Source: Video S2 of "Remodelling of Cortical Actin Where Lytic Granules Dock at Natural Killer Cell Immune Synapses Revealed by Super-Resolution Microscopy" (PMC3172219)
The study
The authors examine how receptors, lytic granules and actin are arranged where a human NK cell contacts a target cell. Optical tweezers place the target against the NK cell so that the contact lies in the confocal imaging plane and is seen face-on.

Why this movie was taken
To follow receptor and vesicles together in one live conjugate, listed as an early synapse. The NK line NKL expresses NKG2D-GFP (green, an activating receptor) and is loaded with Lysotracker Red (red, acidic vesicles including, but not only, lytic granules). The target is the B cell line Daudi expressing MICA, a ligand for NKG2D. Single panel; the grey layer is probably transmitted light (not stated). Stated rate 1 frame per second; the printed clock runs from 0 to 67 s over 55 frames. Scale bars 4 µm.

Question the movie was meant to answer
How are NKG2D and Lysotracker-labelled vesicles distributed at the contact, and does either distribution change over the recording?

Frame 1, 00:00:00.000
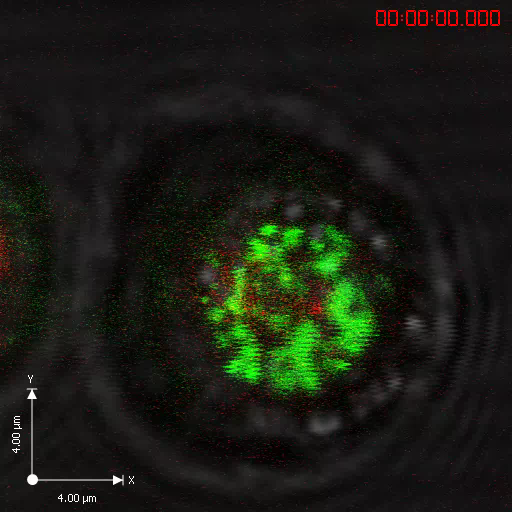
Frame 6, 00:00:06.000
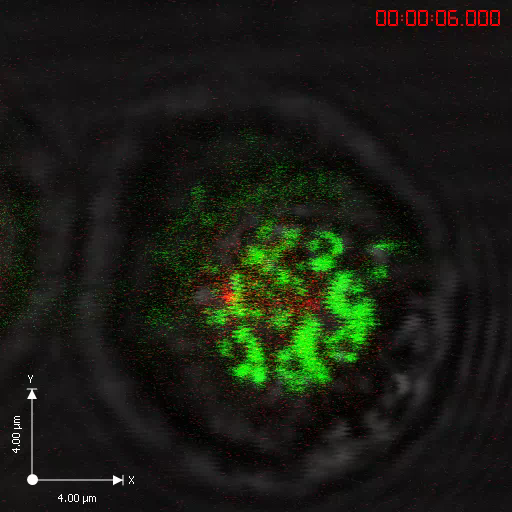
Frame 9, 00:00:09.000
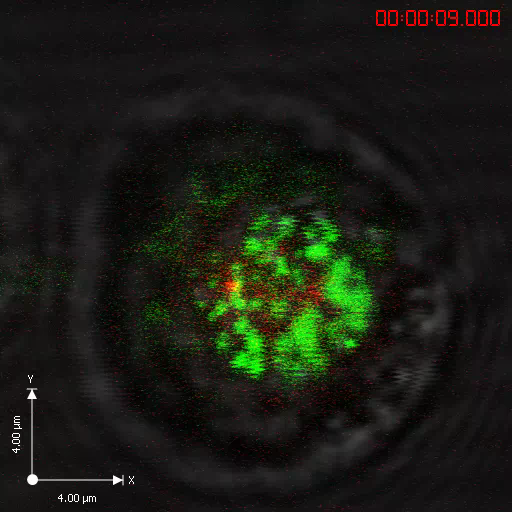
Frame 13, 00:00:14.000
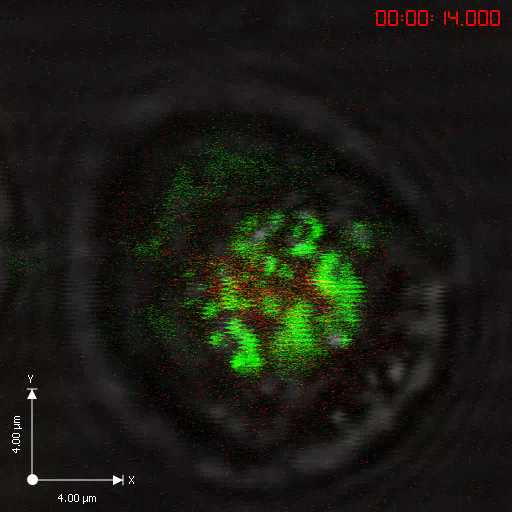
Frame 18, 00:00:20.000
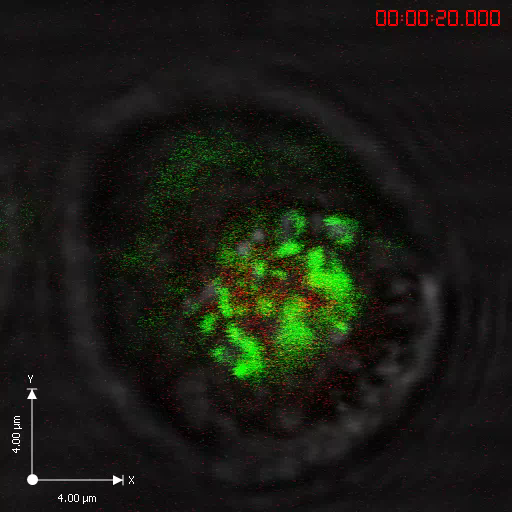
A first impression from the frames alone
NKG2D coarsens and clears from the centre as acidic vesicles fill it. Frames: at 0-4 s the upper and central synapse holds many small NKG2D clusters, and the large arc and lower assembly are separated by gaps. At 47-51 s only a few small clusters remain inside, the border is smoother and more continuous, and Lysotracker fills the cleared area. The cell outline and neighbour signal look alike in the two periods, so focus is roughly matched. The notes say the receptor pattern persists and describe only the vesicles as changing. Inference: microclusters may merge with the border or be lost from the centre while vesicles gather, so receptor sorting and vesicle arrival could be linked. The order of the two is not resolved.

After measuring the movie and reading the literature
Receptor-poor centre appears in one abrupt step
In one natural killer cell contact, the centre shows less activating receptor and more acidic-vesicle signal late in the movie than early, but the change comes in one abrupt step when the imaged plane shifts, so it may be a focus change on top of ring formation that the authors already report.

When a natural killer cell meets a target, NKG2D receptors gather into clusters that later form a ring, and acidic vesicles collect inside it. The first reader saw, within this one early movie, small clusters leaving the centre, a smoother border and vesicles filling the space.

The test that matters most came out badly. If the centre were clearing gradually, it should dim while the view is steady. Instead central green rises over frames 1-10 and 1-35, is flat over 37-55, and the vesicle bias falls after frame 37. The whole difference is a step at frames 35-37, where the clock skips and green area jumps 40% in one frame. No early and late frames share a matching grey layer: best correlation 0.46, against 0.83-0.88 between neighbours in the early frames.

What is seen, in 1 of 1 conjugate, is that late frames have a dimmer centre in green (median 48 to 34) and more concentrated red (centre to annulus 1.75 to 4.24, later 3.03). All 190 early-late frame pairs agree, but they are one event; in the best-matched pairs the difference is smaller. Total red is unchanged. The empty region widens at two thresholds but not reliably at a third.

Other parts of the claim fail. Interior clusters number eight to nine early at the lowest threshold and again at the end; the fall at two thresholds is temporary. The border has less coverage, not more. Coarsening is absent by frame 41.

I therefore judge that a plane or tilt change supplies most of the contrast (about 55%), on a contact that is truly heading for a ring. A real reorganisation within this minute is the main rival (about 40%): the dim centre lasts all 19 late frames, a candidate interior cluster stays in view, and Video S3 of the same cell has a clearer centre and brighter red. Video S1, a second conjugate without vesicle dye, shows clusters becoming a ring. Merging, loss, or receptor sorting driving vesicle arrival is untested and needs z-stacks.

The source paper reports the process: ring in 2-4 min, vesicles inside only afterwards (Figs 1B, 2A), with a similar Vav1 ring in Fig S2. A review states the ring around a secretory domain as known, and cytotoxic T cells show receptors then granules. What could remain new is a partial overlap of the two steps before the ring closes; I give it 20%.

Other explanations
1) Real early reorganisation in this minute, receptor leaving the centre as vesicles gather (about 40%). FOR: direction agrees with Video S3 and with Video S1 (interior spots 12.4 to 2.9, objects 24 to 3); the dim centre persists to frame 55. AGAINST: no gradual trend in either plane-stable stretch, interior cluster count back at 8-9 by the end, border less covered.
2) Bleaching or threshold loss of dim clusters (under 4%): green falls only about 6-10% overall and per-frame scaled thresholds keep the effect at 30 and 40%, not reliably at 50%.
3) Bleed-through of green into red (under 1%): green-red correlation about -0.15.
4) Receptor internalisation rather than movement is a sub-case of rival 1 and cannot be separated.

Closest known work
PMC3172219 (source; opened): same conjugate; clusters to ring, vesicles inside it later. Left as new: only a possible partial overlap of the two steps before the ring closes. PMC3463929 (opened, passages): review stating NKG2D microclusters move centripetally and form a ring around a central secretory domain, citing earlier work (Liu 2009, Abeyweera 2011; not opened), so the receptor pattern is known. PMC4448150 (opened, passages): cytotoxic T cells, receptors cluster centrally within 1 min, granules gather at the centrosome by 2.5 min and reach the synapse at about 6 min; different cell and receptor. PMC9154193 (opened, passages): model of centripetal NKG2D microclusters, no vesicles. PMC3172191 (opened, passages): Lysotracker against actin, no NKG2D. PMC4585260: search result only.

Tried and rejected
Fixed-threshold core counts: no fall. Scaled thresholds with and without blur: hole robust at 30 and 40%, not at 50%. Positive control Video S1: spot and object counts detect ring formation; the empty-circle radius does not (0.74-0.93 µm throughout, as the contact shrinks), so that measure cannot by itself prove a ring forming. Plane-matched comparison: no adequate match, best 0.46. Trends within plane-stable stretches: none in the expected direction for green, and red falls late. Disc radius 28, 35 or 42 px: same sign between early and late. Ordering red rise before green loss: rejected, because tilt changes over the same frames.

